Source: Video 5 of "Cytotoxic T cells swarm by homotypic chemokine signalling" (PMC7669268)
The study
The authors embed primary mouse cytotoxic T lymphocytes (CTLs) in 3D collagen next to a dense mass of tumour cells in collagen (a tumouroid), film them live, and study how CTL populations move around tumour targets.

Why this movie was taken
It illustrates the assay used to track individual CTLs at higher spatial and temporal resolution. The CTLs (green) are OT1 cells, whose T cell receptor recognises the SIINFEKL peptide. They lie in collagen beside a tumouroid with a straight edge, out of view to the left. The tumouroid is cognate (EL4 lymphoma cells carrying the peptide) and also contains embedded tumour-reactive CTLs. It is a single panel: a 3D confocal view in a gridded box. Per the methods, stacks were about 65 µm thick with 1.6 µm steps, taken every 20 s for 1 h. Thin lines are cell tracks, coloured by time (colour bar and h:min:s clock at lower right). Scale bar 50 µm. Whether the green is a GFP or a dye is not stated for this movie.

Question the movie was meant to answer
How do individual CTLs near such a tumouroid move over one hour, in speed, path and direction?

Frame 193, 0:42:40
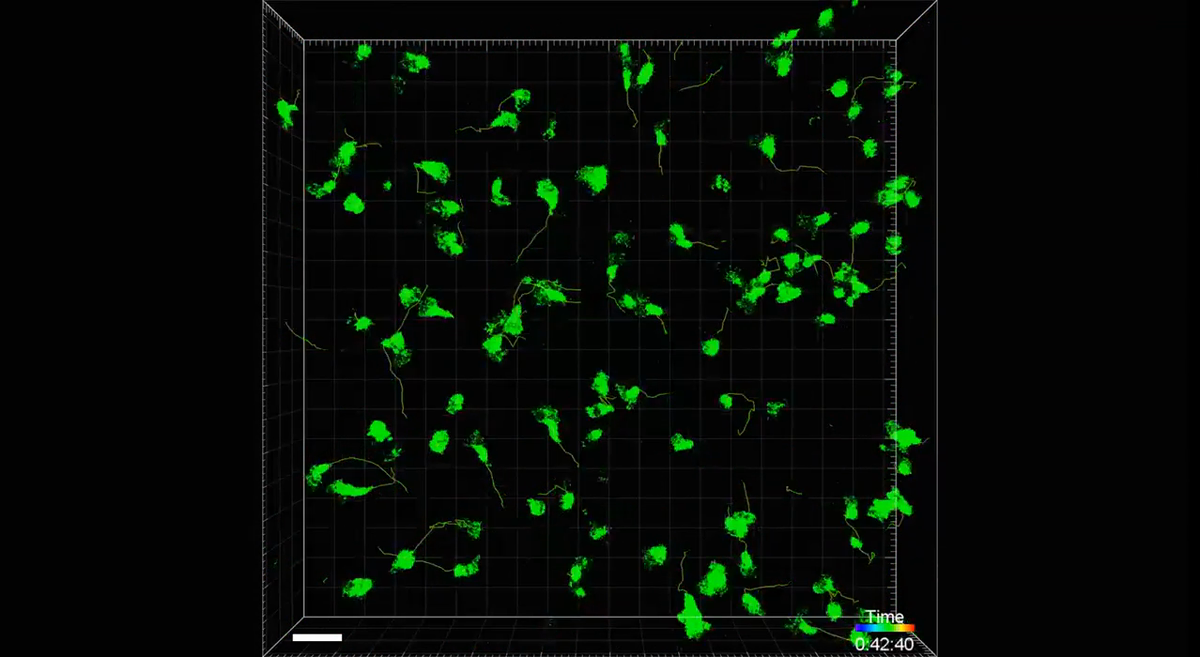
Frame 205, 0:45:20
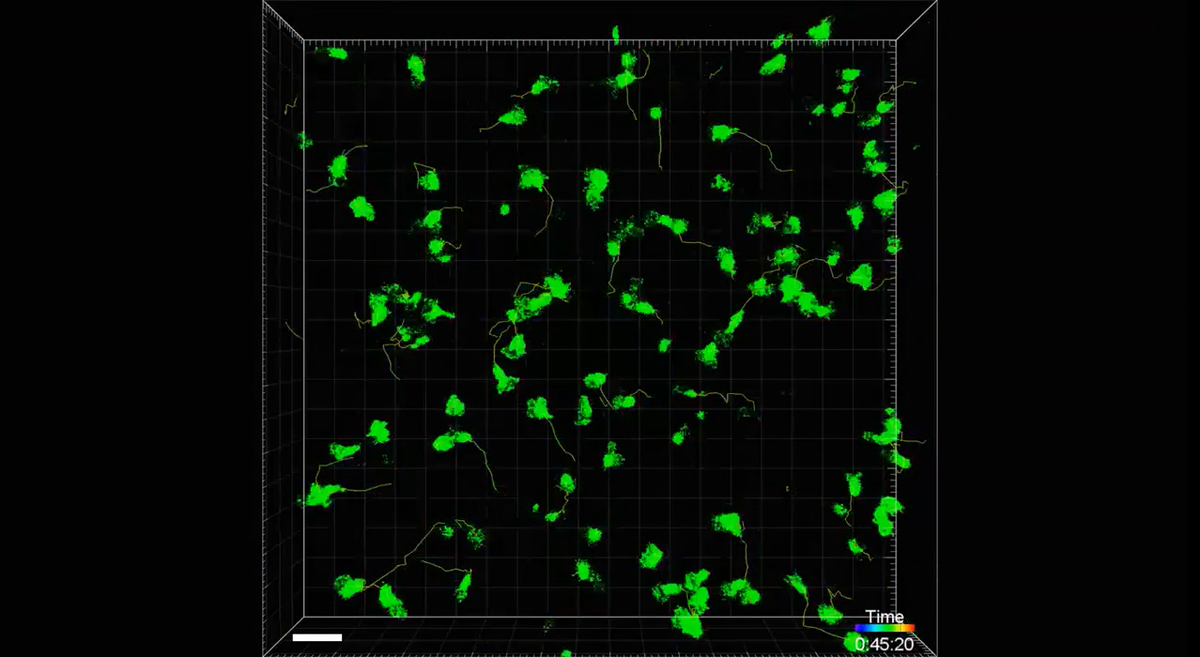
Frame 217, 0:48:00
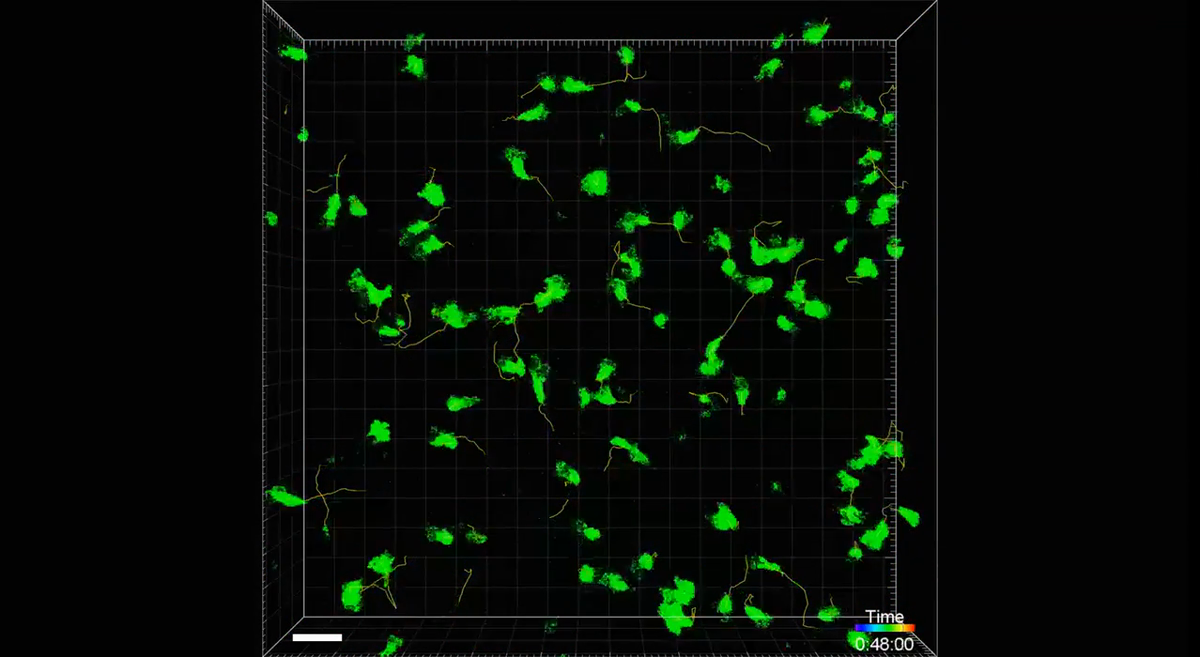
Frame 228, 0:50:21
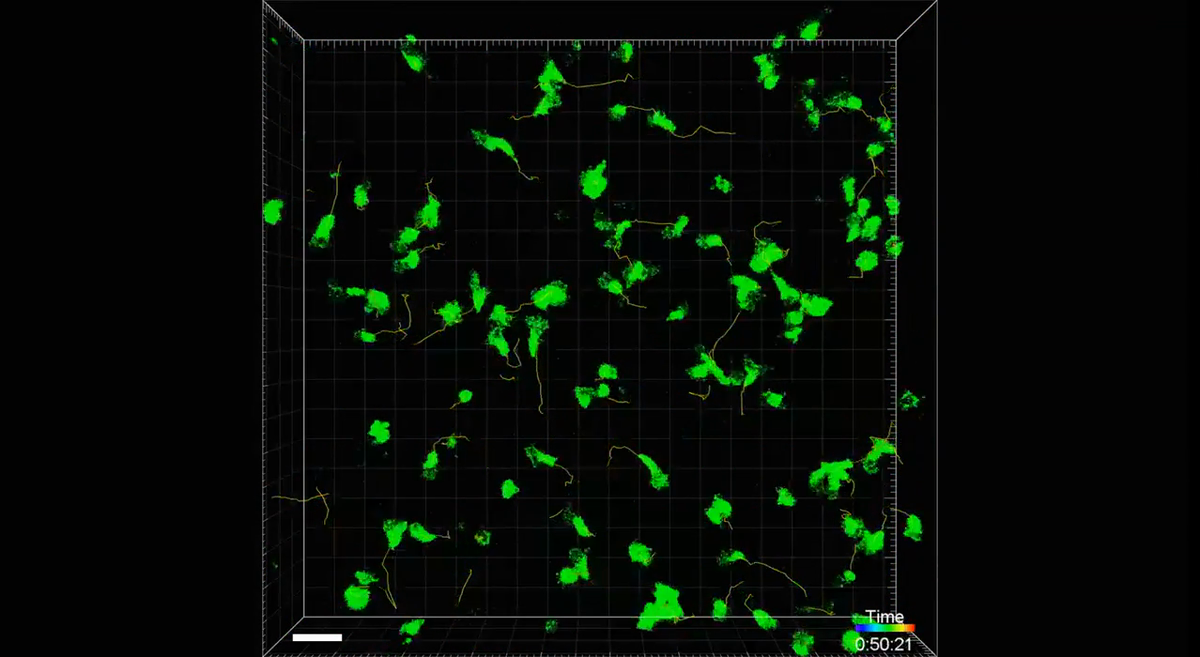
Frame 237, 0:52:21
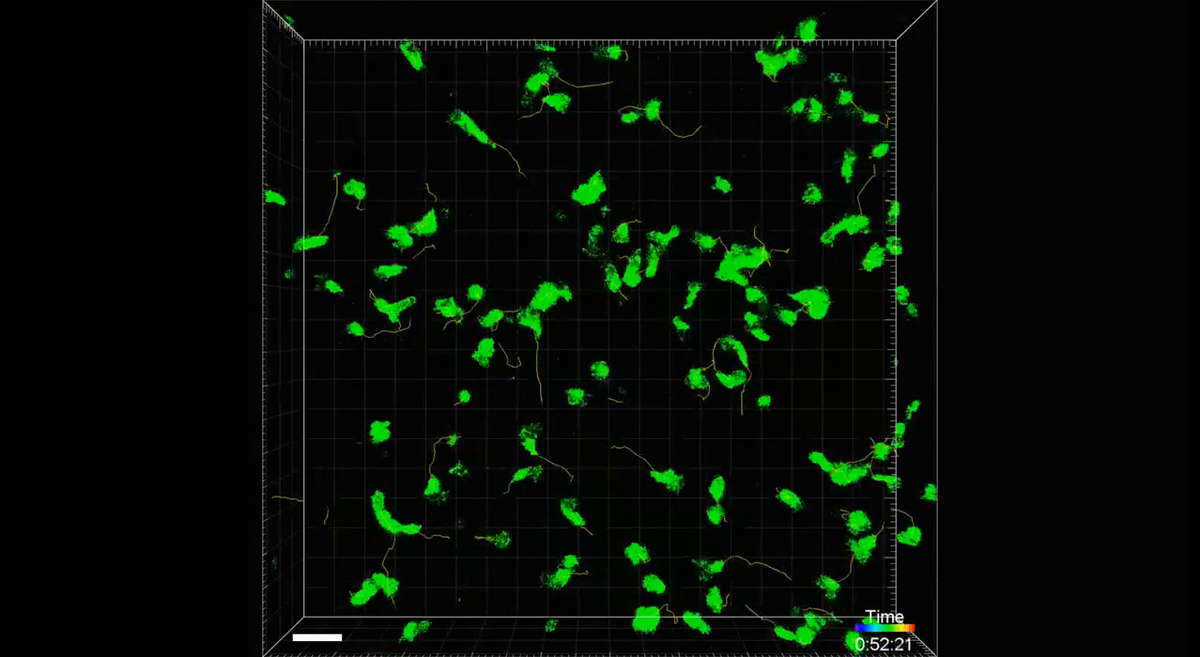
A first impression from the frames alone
CTLs gather round a slow cell and briefly enclose an unlabelled space, possibly a hidden target. Frames: a compact CTL at this site barely moves from about 42:40. A thin CTL arrives along a straight path and abuts it by about 46:00-48:00. Two arched CTLs then form an almost closed ring round a dark space roughly 20-30 µm across at 52:21. The space persists as the ring opens, and a slow cell remains beside it to the end. The notes proposed dense collagen or an obstacle. Established: CTLs slow and flatten against cognate targets, and tumour cells are not shown in this view. Inference: an EL4 cell that escaped the tumouroid could sit in the space, so the order of events could be one arrest followed by recruitment. The site is in a crowded area, so chance is a serious alternative, and the cells' identities are followed only by position.

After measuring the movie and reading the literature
Chance ring of passing killer T cells
Two bent killer T cells briefly frame a dark gap about 25 µm wide, but gaps enclosed this much are about as common when the cells are shuffled at random, and no hidden tumour cell can be seen or ruled out in this view.

What cannot be tested comes first. The movie shows no tumour label, no collagen and no depth, so the contents of the gap, and whether the two cells lie at one level, are unknown.

What is seen. Between about 51 and 53 minutes, two killer T cells (CTLs) bend round a dark gap some 25 µm wide. Earlier a thin CTL had come down a straight path and touched a slow, compact one. The ring is open on the left, where a drawn track line completes it to the eye; cells cover at most 0.69 of the circle. The compact cell is slow but not stopped: 1.5-3.7 µm/min net over four minutes, around a population median of 2.6. Cells merge at frames 208-226, so identities are uncertain.

Is it more than chance? The movie has 67 episodes at the same enclosure threshold. Shuffled cells give 1.125 such gaps per frame against 1.0 observed. The gap then stayed empty for 113 timepoints, but 18% of sites empty at that moment did so at least as long. Crowding near the site rose to about the 90th percentile, fell to the 76th, and had been as high at frame 130. Both cells go round in the same sense, yet across the movie 60 of 112 such pairs do so, against 52 opposite, and 41 of 112 sweep at least as far. Tracking errors may inflate that 41.

Two results count against chance. Cells with shallow concave sides facing a shared gap are commoner than shuffled, 0.99 against 0.68 per frame; at this site's depth the difference is small, 0.30 against 0.25, and it vanishes for deep ones. And stray tumour-coloured spots do lie among CTLs in a non-cognate field of Figure 3-supplement 1. None appeared in 7 sampled frames of the cognate panel of Video 6, at low resolution. I therefore lower chance to about 68%, and raise a hidden target to about 10% and matrix guidance to about 18%.

Paper and literature. Nine figures and supplements and the text passages read concern whole tumour masses or pooled tracks; none describes this. PMC8410835 shows several CTLs attacking one visible tumour cell, and PMC2276041 describes tortuous, shape-changing T cell movement in collagen.

Conclusion. One pair of crescents is shown. Recruitment by a hidden target is not: no test used here singles this site out, and only the raw tumour channel with depth could settle it.

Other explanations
1. Local matrix geometry or a shared path steering both cells: about 18%. FOR: same-sense passage, shared track, shallow facing-concavity excess. AGAINST: same-sense pairs are not in clear excess, 60 of 112; CTL signal lay over the site earlier. No collagen image.
2. Stray EL4 target with recruitment: about 10% (raised from 4%). FOR: tumour cells are not displayed; Fig 3-supplement 1A shows many small magenta spots scattered among CTLs well beyond a non-cognate tumouroid edge, so stray tumour material does occur in this assay; Video 6 non-cognate has 1-2 such objects beyond the border in 6 of 7 frames. AGAINST: 0 of 7 sampled frames in the Video 6 cognate panel, at low resolution and a high threshold that would miss small spots; the slow cell is within ordinary speeds; both crescents move on within minutes; local crowding subsides. Many of the magenta spots look smaller than this gap.
3. A dim or unlabelled CTL, dead cell or debris: about 4%, no evidence either way.
Display effect: green is saturated and the track line completes the circle; it exaggerates the ring but does not create the crescents.

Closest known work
Nearest opened: PMC8410835 (passages). Same: OT1 CTLs, several contacting one target in sequence or together, with altered track, slowing and shape change. Differs: the target is visible and median contacts last 15-30 min; here no target is seen and the crescents last minutes. Nothing is left as new beyond one unexplained local arrangement.
PMC2276041 (opened, passages): T cells in 3D collagen follow tortuous paths, averaging about 7 µm/min, with profound shape change within seconds, putatively guided by fibres. This covers curved, transiently slow cells; it does not describe paired passage round a gap in the passages read.
PMC7669268 (source, opened, passages): CTLs engaged at a tumour mass recruit others; same logic, different scale.
PMC6764016 (abstract opening only): CD8 T cell clusters round infected liver cells.

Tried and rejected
Enclosure by ray coverage against shuffled cells: no excess. Gap persistence: ordinary. Co-rotation: first scan missed the site through a track identity swap; repaired by hand, site recovered, 60 vs 52. Arrested recruiter: within ordinary speeds. Facing concavities: not rejected at shallow depth, small difference at the site's depth. Stray tumour cells: none in the Video 6 cognate panel, but spots seen in Fig 3-supp 1A. Signal in the gap at 5x gain: only compression noise and grid.

